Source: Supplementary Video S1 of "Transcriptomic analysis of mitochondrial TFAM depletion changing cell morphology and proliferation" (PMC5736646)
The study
The authors use siRNA to deplete TFAM, a nuclear-encoded factor needed for transcription, replication and packaging of mitochondrial DNA, in the human gastric cancer cell line MKN45, and examine the effects on the cells and their gene expression.

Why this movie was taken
To follow live cells after siRNA transfection. Two bright-field time-lapse fields are shown side by side: left, "Channel 1", control; right, "Channel 2", TFAM knockdown. The channel names are recorder labels, not fluorescence colours; there is no fluorescent marker. The condition labels are visible in the last frame but not in the first. Untreated MKN45 cultures contain both adherent polygonal cells and piled-up oval cells. The text says recording covered 96 h after transfection, at 37 °C and 5% CO2; no clock or scale bar is visible in the two frames checked, and the frame interval is not stated. Which of the two TFAM siRNAs was used here is not stated.

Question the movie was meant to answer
Do the shape, arrangement or number of cells differ over time between the control and TFAM siRNA cultures, and if so, when and how?

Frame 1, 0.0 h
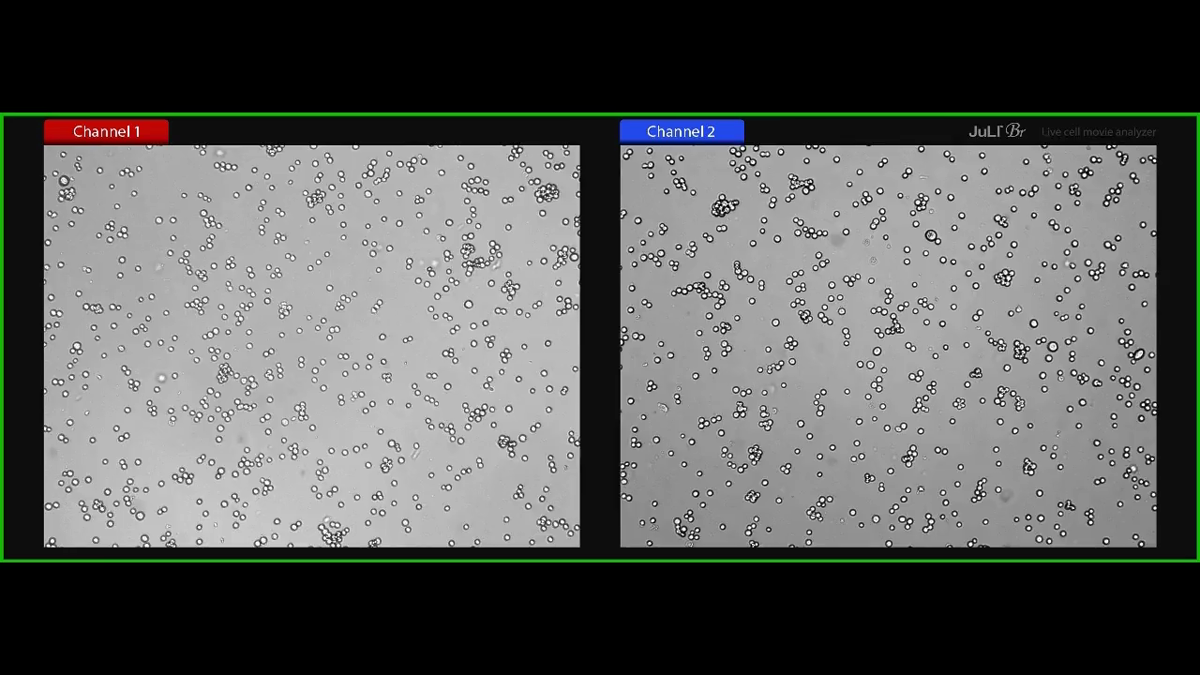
MKN45 gastric cancer cells have settled on the dish as a suspension and have not yet spread: in both cultures nearly every cell is a smooth, refractile sphere, alone, in a short chain or in a small clump. Without visible protrusions or flattened edges, they have probably been freshly detached and plated, with integrin adhesions and an actin-supported spread shape still to be rebuilt. The clumps may be incompletely dissociated cells or early cell-cell contacts. An established culture of this line mixes adherent polygonal cells with piled-up oval ones, so attachment, spreading and division should come next.

The experiment probes how far this depends on TFAM, which packages mitochondrial DNA and supports its transcription and replication. That genome encodes 13 respiratory-chain subunits plus the rRNAs and tRNAs to translate them. The siRNA destroys TFAM mRNA, but existing TFAM, mitochondrial DNA and respiratory complexes must then decay or be diluted by division, so any effect should probably lag, and glycolysis may buffer it.

The control and TFAM siRNA cultures now match in cell shape and roughly in density, giving a fair baseline; the knockdown cells' darker outlines probably reflect focus or illumination. Bright field shows neither TFAM loss nor mitochondrial function directly.

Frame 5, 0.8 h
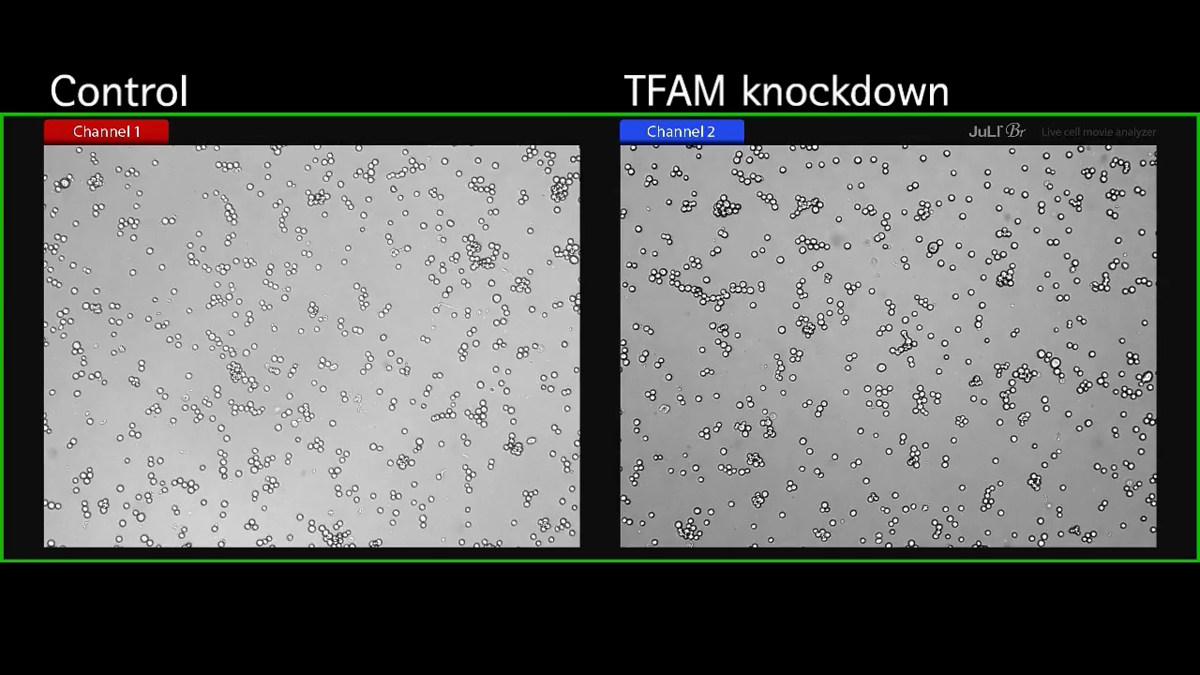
The cells in both cultures are still loosely held and are gathering into groups before they spread. Nearly all remain refractile spheres, but they shift and touch. In the TFAM siRNA culture, one chain lengthens as small groups already present beside its ends join it, so it grows by collision and sticking, not division. A control clump rearranges too, its cells rolling over one another while staying together. This favours early cell-cell contact as one source of the clumps, though some were present from the start.

Without visible protrusions, the movement is probably mostly passive, from medium convection and pull by sticking neighbours, with substrate adhesion still weak. Which adhesion molecules hold the cells is not shown; MKN45 is reported to carry a mutant E-cadherin, so normal cadherin junctions cannot be assumed.

Shape and approximate density still match, and no knockdown effect is visible. The longer chain could simply reflect where cells happened to settle.

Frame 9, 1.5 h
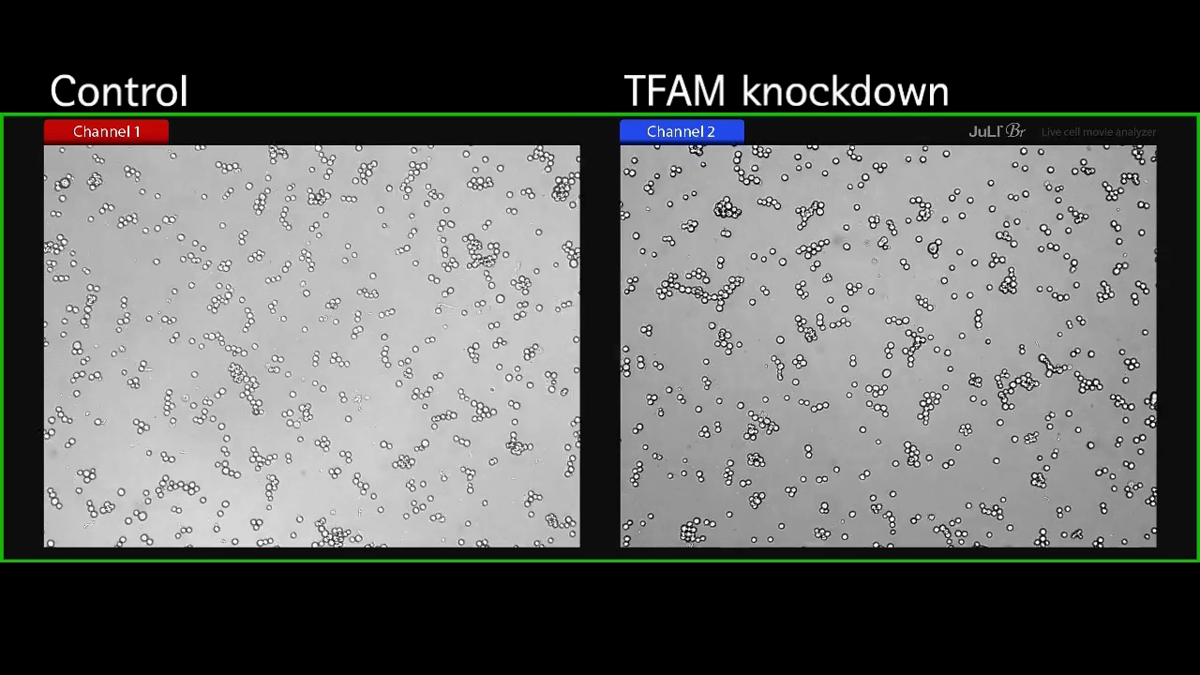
Cell-cell sticking is outpacing spreading in both cultures: singles and pairs are being gathered into chains and small clusters, while the cells stay round and refractile. In the TFAM siRNA culture, neighbouring groups fuse and a short chain joins a larger clump, mostly by about 1.1 h; afterwards these groups shift little. The slowing could mean that convection is settling or that early, still unspread contacts with the dish are starting to hold. The control also forms more short chains, so aggregation is not specific to the knockdown.

One unusually large, bright cell in the TFAM siRNA culture loses its smooth outline by about 0.9 h and is replaced by an irregular knot among its neighbours by 1.1 h. It probably collapsed or ruptured, perhaps after damage from detachment or transfection, although overlap with neighbours could mimic this. A single cell so early is poor evidence for TFAM loss, and the two cultures otherwise remain similar.

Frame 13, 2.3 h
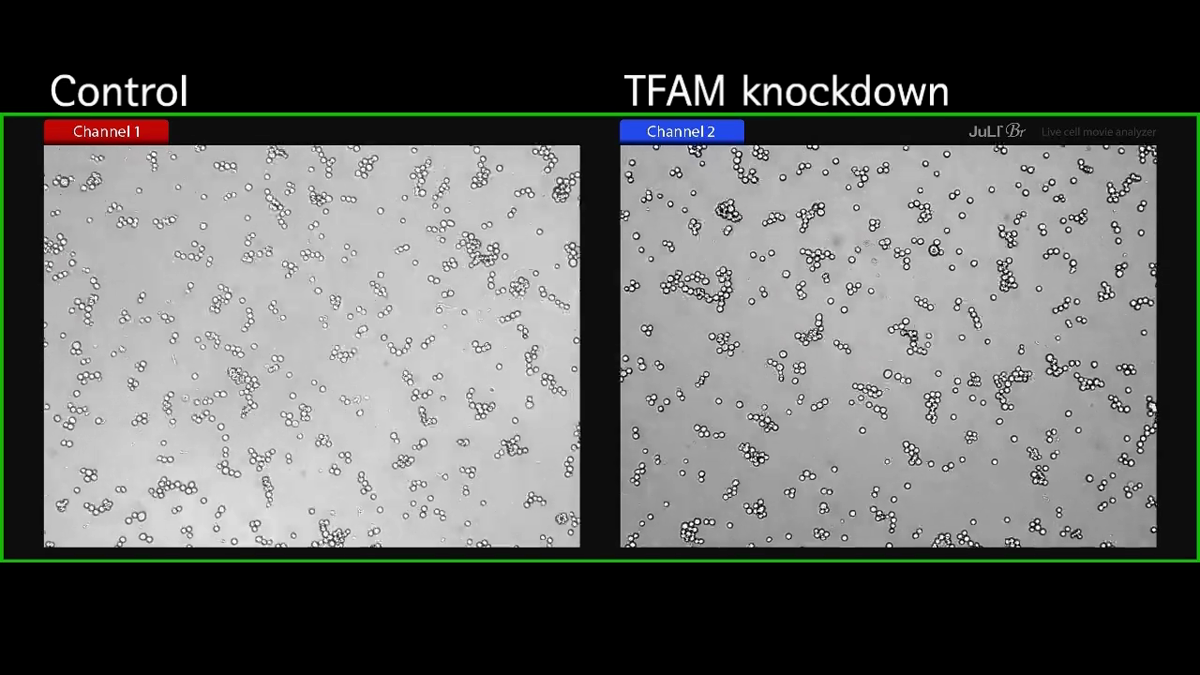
Cell-cell adhesion still dominates in both cultures, and in the TFAM siRNA culture aggregation moves from collecting single cells to fusing and reshaping whole groups. By about 1.9 h a short chain has joined a neighbouring branched cluster and another chain has bunched up with the cells beside it; by 2.3 h two more groups have met adjacent clumps. A short chain tilts as a unit without breaking, so its cell-cell bonds outlast any hold on the dish. That weakens my earlier suggestion that contacts with the dish were starting to fix the groups: any pause was local or brief.

Cells probably roll to gain more neighbours, with contact adhesion, possibly helped by cortical tension, drawing open chains into compact clusters. Bright field cannot separate this from passive drift.

Control cells are also gathering into more chains and clusters. Nearly all cells in both cultures remain round, with no clear spreading or division, so no knockdown-specific effect is evident.

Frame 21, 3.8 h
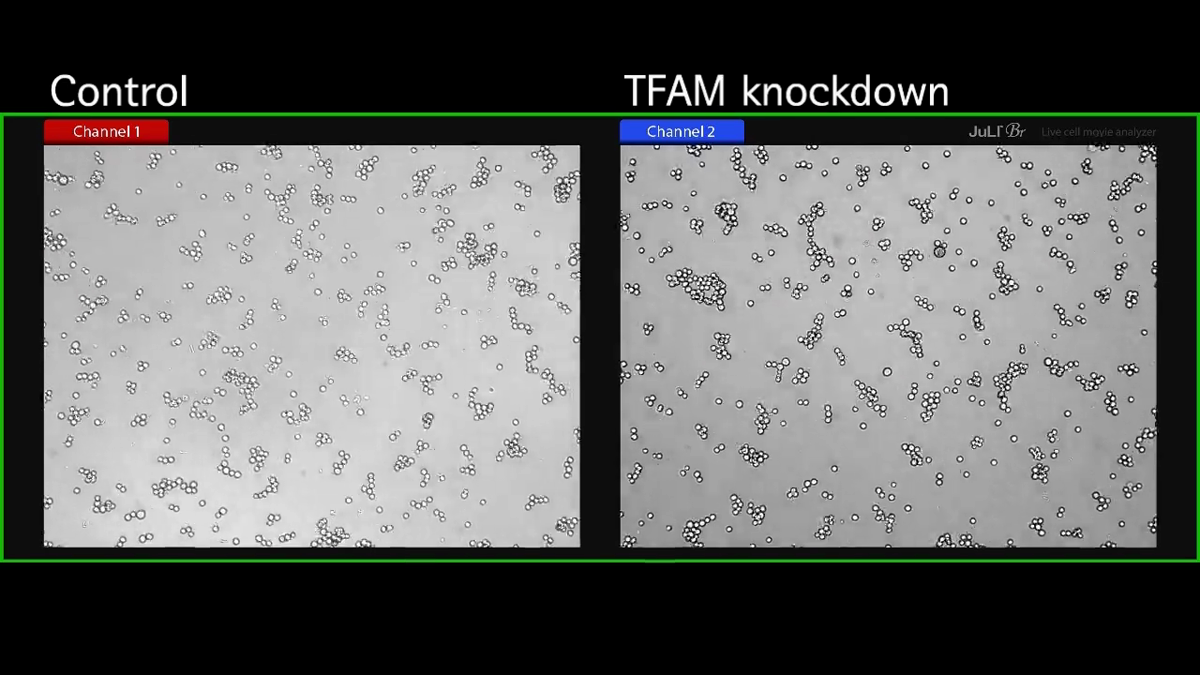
The cells are still sticking to one another rather than to the dish, and their open groups are now closing up. In the TFAM siRNA culture, a large loop of cells folds in progressively, and by 3.8 h it is a compact mass with only a small gap left inside. Two neighbouring chains merge by about 3.0 h, and two clusters become linked by a thread of cells between 3.6 and 3.8 h. A four-cell chain swings round intact by 3.6 h, so anchorage to the dish remains weak. Folding that adds contacts within a group supports adhesion-driven compaction over drift alone, although drift may still bring groups together.

One large cell in the knockdown culture gradually loses its bright interior and turns grey and grainy, from about 3.0 h. It is probably losing membrane integrity and dying, though flattening or a focus change could look similar.

Control cells also continue to cluster, and both populations stay round, without clear spreading or division. The knockdown clumps look somewhat bulkier, but chance settling could explain that.

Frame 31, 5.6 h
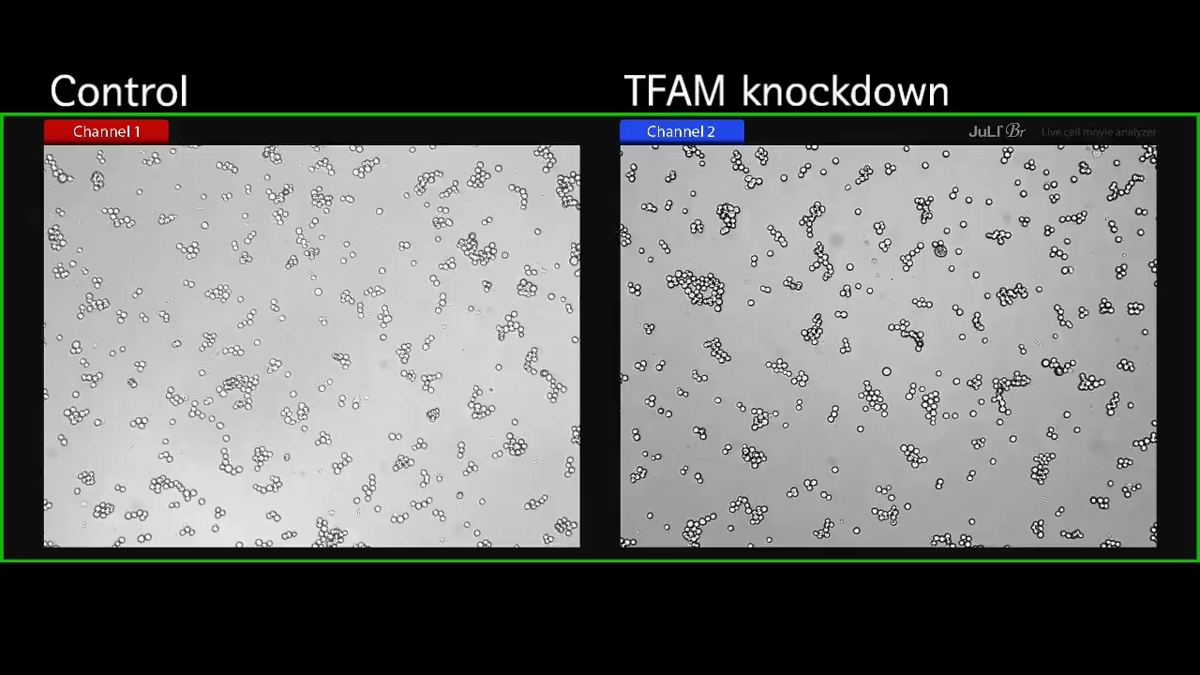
The cells' bonds to one another are holding but are not permanent: groups now pivot, compact and sometimes come apart. In the TFAM siRNA culture, two neighbouring clumps swing from upright to nearly level, one mainly by 4.7 h and the other continuing to 5.6 h. Their cells stay together, so these clumps still have little firm hold on the dish. Nearby, a short chain parts into a small group and a pair between 5.3 and 5.6 h, and the thread that joined two larger clusters has opened into a gap. My earlier description of that linkage therefore captured a transient contact. Thin links with few contacts probably fail when the groups at each end contract or are pulled by drift, whereas cells with many neighbours are held more securely.

A large round cell at the end of another knockdown chain elongates at about 4.3 h and is replaced by two smaller touching cells by 4.5 h, probably a division, since no free cell approaches it. The grey, grainy cell keeps that appearance, which favours death over a brief focus change, but remains one cell.

Control cells also stay round and clustered. Neither culture shows clear spreading, and no knockdown-specific effect is evident.

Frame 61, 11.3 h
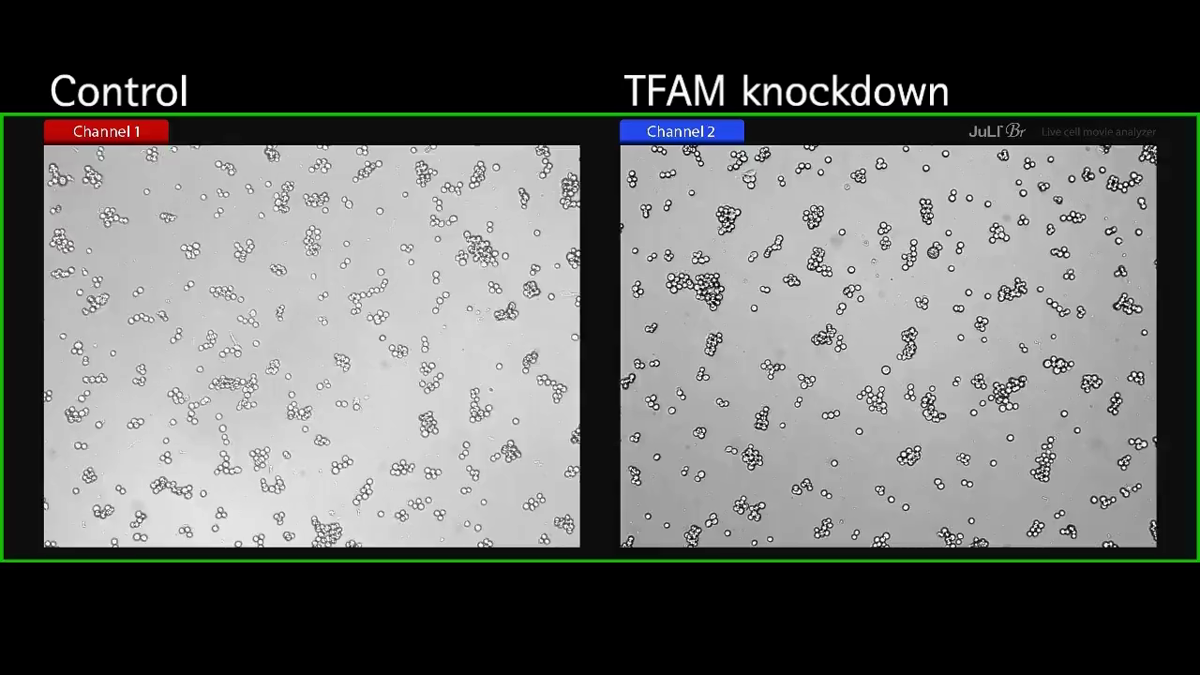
Compaction is now the dominant process: cells in both cultures keep exchanging loose contacts for more neighbours, so open chains become dense clumps. In the TFAM siRNA culture, an elongated group shortens gradually into a rounded cluster by 11.3 h, and a branched chain folds into a thick column by about 10.4 h. Several clumps become darker and more overlapped, so cells are probably climbing onto one another, a first step toward the piled-up form typical of this line. Adhesion, perhaps helped by cortical tension, would favour this.

Thin links still fail, as two small groups part between 7.5 and 8.5 h, and a short chain keeps turning back and forth, showing that its hold on the dish remains weak.

The cells are also cycling without having spread: one isolated, round knockdown cell elongates at 10.9 h and is two smaller touching cells at 11.1 h, a clear division. The grey, grainy cell persists without obvious fragmentation. Control groups also tighten, and neither culture clearly spreads. Since both lag alike, delayed spreading cannot be attributed to TFAM loss; plating or transfection conditions, or this line's weak attachment, are likelier causes.

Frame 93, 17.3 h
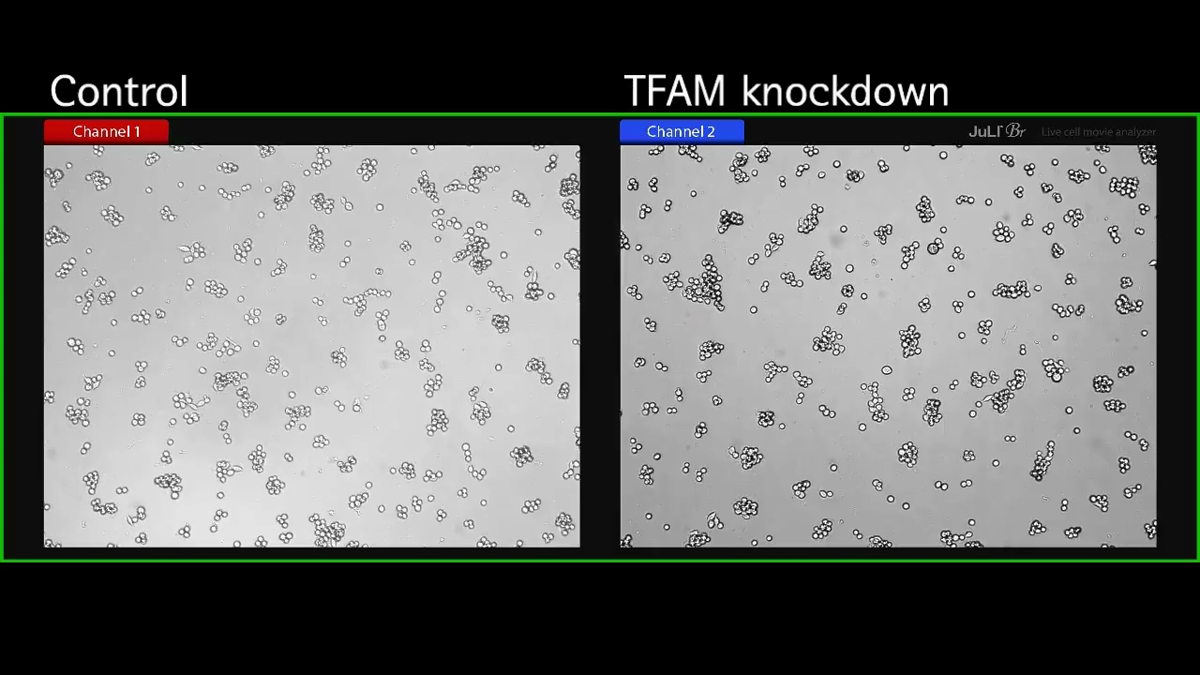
Compaction continues, but a few cells now seem to be gripping the dish. In the TFAM siRNA culture, a cell at the edge of a large clump draws out into a tapered spindle, clearest at 16.4 h and still present at 17.3 h. A few control cells at clump margins also look elongated by 17.3 h. This is probably the start of integrin-based adhesion and actin-driven spreading, though a cell stretched between neighbours could look similar. The great majority remain round.

Cell-cell contacts still dominate: the side arm of the largest knockdown clump is drawn in, mostly after 14.3 h, and a short curved chain closes into a compact group by about 14.3 h. Nearby, a pair and a single cell join as a short chain by 16.4 h, so some growth in group size is still aggregation.

Division adds to it in both cultures: an isolated round knockdown cell splits at about 11.5 h and a control cell at 12.2 h, each passing from one sphere to a touching pair within about 20 minutes. The grey, grainy cell survives intact with neighbours stuck to it, so my suggestion that it was dying is now less secure. No TFAM-specific difference is evident.

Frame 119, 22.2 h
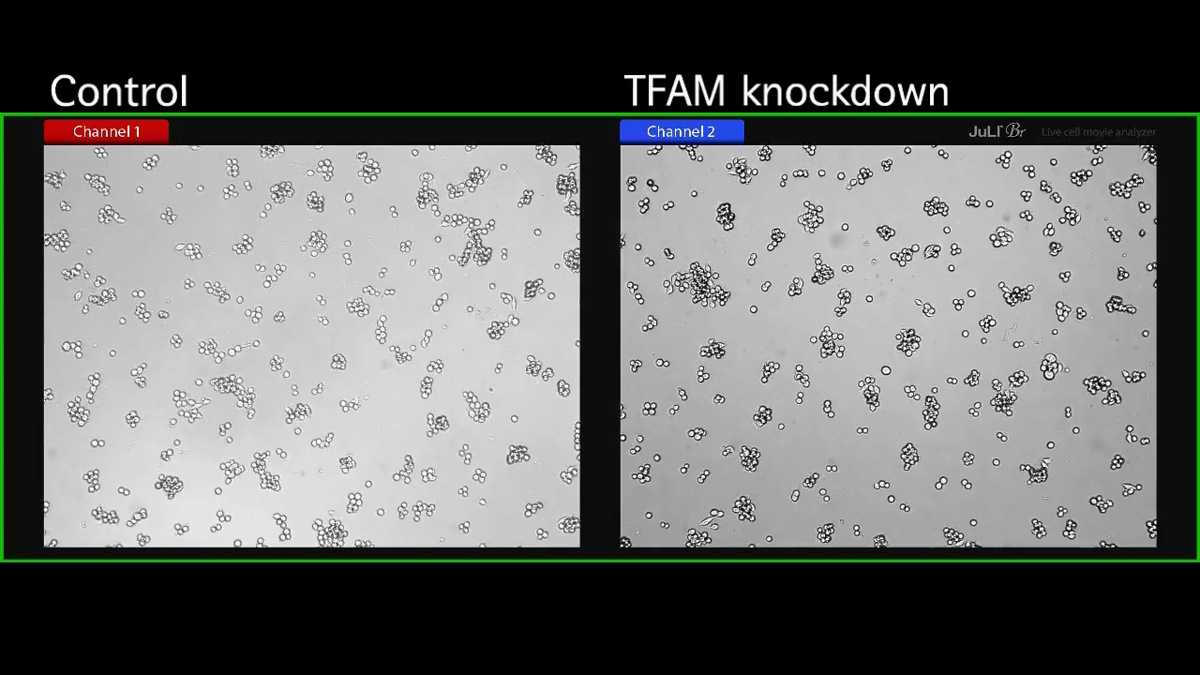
Some cells now grip the dish well enough to change shape, although cell-cell adhesion still dominates. In the TFAM siRNA culture, a member of a small group draws out into a tapered spindle by 19.8 h and remains extended at 22.2 h, while cells at the edge of an upper clump also elongate. Control cells show similar slender forms. Their persistence strengthens the case for integrin-based spreading driven by actin.

The grey, grainy cell becomes angular and tapered from about 19.8 h, so flattening onto the dish now seems likelier than the death I first suggested.

The largest knockdown clump draws in, and a loose chain folds into a compact cluster by 22.2 h, so cohesion still reshapes groups. Both cultures keep dividing: isolated round cells elongate and cleave into touching pairs at about 19.3 and 20.3 h in the knockdown, and at 20.3 and 20.8 h in the control. Entry into mitosis therefore does not wait for spreading, nor has TFAM siRNA stopped it. Most cells in both cultures stay round, and no TFAM-dependent difference is evident.

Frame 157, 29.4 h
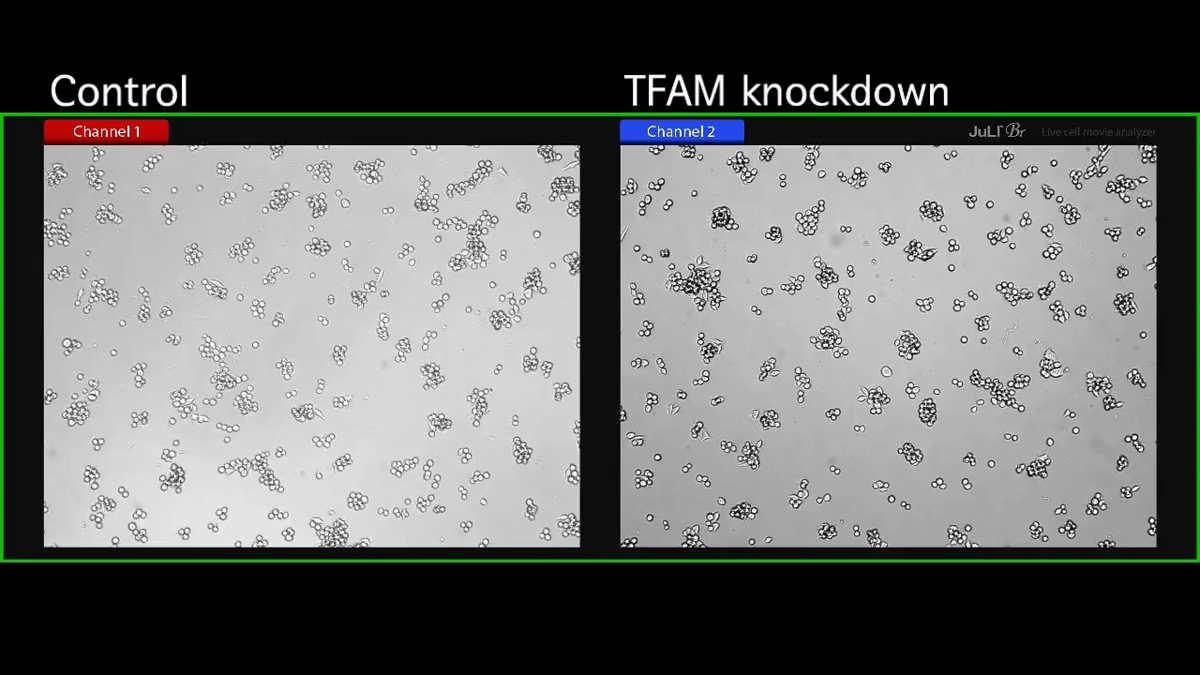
Cells are now pulling on the dish as well as on each other, so active spreading joins cohesion in reshaping the groups. In the TFAM siRNA culture, tapered cells fan out from clump edges, notably around the largest clump. Near a lower set of clumps, spindles extend from about 24.7 h, and the clumps have merged into one elongated aggregate by 29.4 h. Another clump stretches alongside a spindle and parts into two by 29.4 h, so traction can probably both bridge and break groups.

Spreading is still reversible: one spindle in a small group shortens from 25.8 h and is replaced by rounded cells by 28.2 h. Retraction is likeliest, though mitotic rounding is possible.

Division continues in both cultures: isolated round cells cleave into pairs in the knockdown at about 23.1, 23.5, 26.4 and 27.3 h, and in the control at 28.4 h. One knockdown cell about twice the usual width seems to fail. It elongates at 25.6 h, breaks into lobes split by deep clefts from 26.2 h, then the clefts close and by about 29.2 h it is one broad oval with a grainy centre. This sequence fits cytokinesis failure, which would leave a polyploid cell, although nuclei are not visible and violent blebbing could look similar.

Control groups also merge and tighten. Spreading looks somewhat more obvious in the knockdown.

